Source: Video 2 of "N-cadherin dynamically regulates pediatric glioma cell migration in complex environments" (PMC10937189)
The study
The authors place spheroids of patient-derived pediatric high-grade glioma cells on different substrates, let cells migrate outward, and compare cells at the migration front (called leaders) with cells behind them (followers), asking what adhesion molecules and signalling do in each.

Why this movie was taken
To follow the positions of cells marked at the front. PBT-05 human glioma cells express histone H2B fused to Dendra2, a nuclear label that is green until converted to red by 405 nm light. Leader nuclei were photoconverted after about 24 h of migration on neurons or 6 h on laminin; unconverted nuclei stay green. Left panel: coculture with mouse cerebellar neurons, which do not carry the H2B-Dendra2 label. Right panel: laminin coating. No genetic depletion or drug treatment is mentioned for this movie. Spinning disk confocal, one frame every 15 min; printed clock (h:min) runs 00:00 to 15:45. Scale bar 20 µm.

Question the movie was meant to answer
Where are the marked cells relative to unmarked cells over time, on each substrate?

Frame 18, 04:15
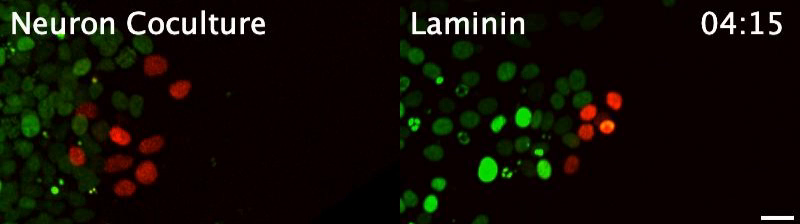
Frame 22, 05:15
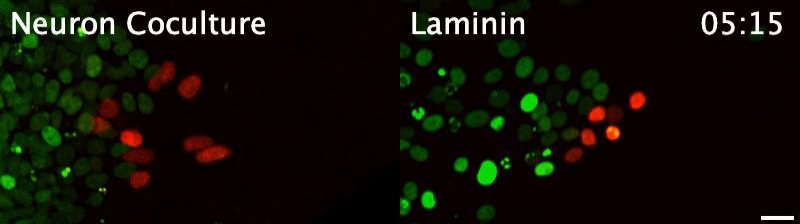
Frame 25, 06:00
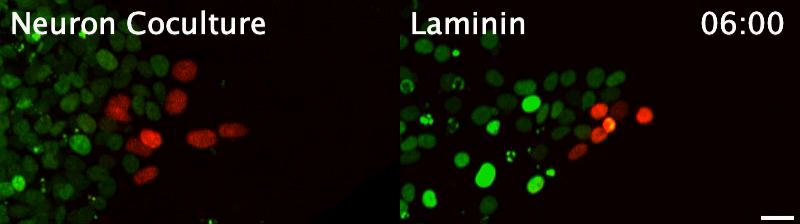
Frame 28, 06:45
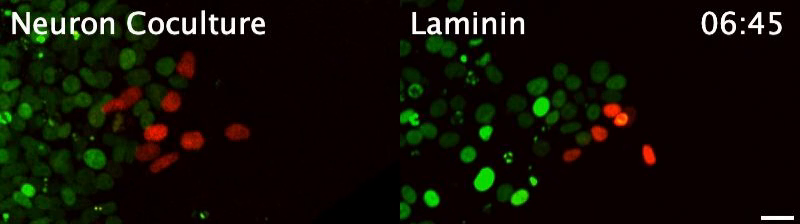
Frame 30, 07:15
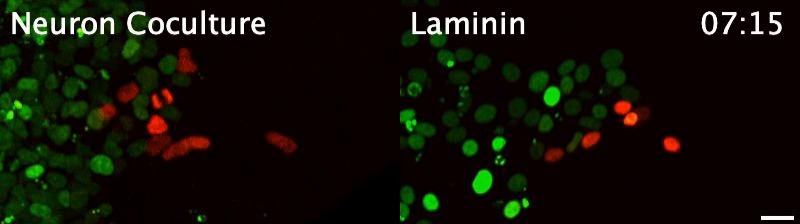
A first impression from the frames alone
Unconverted and converted H2B signals separate within one leader nucleus and stay apart for about 12 h. Seen: the nucleus shows a crescent around a darker hollow by 03:45-04:15, a lobe at 07:30, then from 09:45 a focus with relatively more unconverted signal that turns with the nucleus and is still attached at 15:45. Known: conversion and H2B exchange normally leave both forms mixed through chromatin, so condensation alone should raise both together and not change their ratio. Inference: either the converted channel is saturated on display and this is simply a dense chromatin body, or the focus differs in history: newly made H2B in a separate micronucleus-like body, a shielded or partly converted compartment, or an engulfed fragment from an unconverted cell. The earlier argument from constant total unconverted signal favours the cell's own chromatin but does not explain the ratio.

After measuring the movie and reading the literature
One marked nucleus condenses; colour split unproven
In 1 marked cell in 1 film, the nucleus at the tip abruptly shrinks and later carries a dense bright lump, but because red is at its display maximum across that nucleus, the film cannot show that the two colour forms of the histone really separated.

The test that the headline needs cannot be run: a green/red ratio of body and focus from unsaturated stacks. Red is at the display ceiling in both, and was before the event. What can be said concerns 1 nucleus in 1 film.

Seen: the converted cell at the laminin tip has a large, even nucleus. It shrinks between about 03:00 and 03:45, and in one 15-min step its chromatin becomes a crescent round a hollow. Two patches follow, then a lobe, and from about frame 38 a compact body beside a smaller nucleus, still there at frame 64. Green unevenness jumps from 0.13 to 0.39. Bright green in a clipped converted nucleus appears in 49 of 320 laminin nucleus-frames; all 49 are this nucleus, in every frame from 16 to 64. The focus is weak at frames 36 and 46, so one constant object since 03:45 is not shown.

Untested: whether the focus has relatively more unconverted histone, its cause, and whether the cell dies. Most evidence fits gathered chromatin under a clipped red display. Summed green changes little. In 2 of 2 converted mitoses measured, condensation raised displayed green/red, in one unclipped nucleus from 0.15 to 0.30 and back. A second converted nucleus that shrank and clipped also gained displayed green.

Three results go against this reading. The second compacted nucleus made no focus. Modelling of clip and codec puts the focus red at 600-1,000, below the 1,300 or more expected at equal ratio, though the reference is loose; up to two-fold real enrichment remains possible. Summed green may drift up by 10-20%. Death is also doubtful, since the nucleus goes on moving at 15-30 um/h, at or above the field median of 10.7; it could be alive, carried or engulfed.

A rim stage before apoptotic bodies is known (PMC4223357), and H2B-Dendra2 domains of different colour can stay distinct for an hour (PMC2838829), so neither the shape nor lasting domains are new in kind. An engulfed green fragment is less likely: the patches appear inside the nucleus and none arrives.

The paper prints this cell as number 3 in Fig. 6 G, yellow-centred at 6, 9 and 12 h, without comment in the passages read. Figs. 2, S3 and S4 add nothing on it. One example cell in the leader/follower exchange panel thus has an abnormal nucleus; one cell says nothing about the published 40-60%. Raw stacks, a caspase label and a membrane label would decide. The other movie has no nuclear label.

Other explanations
1. Engulfed or adhering fragment of an unconverted cell, about 12%. For: yellow tint, bright green debris in the field, rim model mildly favours excess green. Against: patches first form inside the crescent nucleus, red in the focus is also at clip, no arrival seen. Needed test, a membrane label or second chromatin colour, cannot be run.
2. Micronucleus-like bud or compartment with its own history (new H2B, less-converted chromatin), about 13%. For: stays 3-8 px from the body; partly converted H2B-Dendra2 domains keep sharp edges for 1 h (PMC2838829), so the forms need not mix. Against: green uniform for 3.5 h before, no mitosis of this cell before the event, at most a small green gain.
3. Separate green nucleus or debris overlapping in z, about 5%. For: 10x/0.45 objective, dim green nuclei cross often. Against: keeps with this nucleus in all 49 frames through rotation and displacement. No z-stack to test.
4. Photophysics (different quenching or pH response of the two forms), about 5%: untested.
Whether the cell is dying, alive or carried inside another cell is a separate open question.

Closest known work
Nearest opened: PMC2838829 (passages). Same: H2B-Dendra2; variable conversion leaves residual green; red and green domains stay distinct in one nucleus. Differs: HeLa, domains made by partial illumination, 1 h, no condensation.
PMC4223357 (passages): condensation with a rim stage, then apoptotic bodies. Differs: induced in DT40 cells, no two-colour histone.
PMC2713420 (passages): apoptotic pyknosis and H2B phosphorylation. Differs: no two-colour histone.
PMC6695441 (title and abstract only): non-professional phagocytosis, a lead for the engulfment rival.
Left as new: only that 1 converted glioma leader on laminin shows such a collapse and stays displaced with a lasting body for 12 h. Sorting of old and new histone would be new but is not shown. Searches were limited and found no closer match.

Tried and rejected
Direct body/focus ratio: red clipped in both. Rim ratio: confounded by chroma offset; forward model gave mild evidence against my reading but was not decisive. Yellow bodies in the neuron panel: near ceiling in many frames, not usable. Other converted nuclei: no second case. Video 1: wrong modality. Repeated frames: none. Dropped: certain death (displacement continues), and the premise that condensation leaves the displayed ratio unchanged (2 of 2 mitoses contradict it).

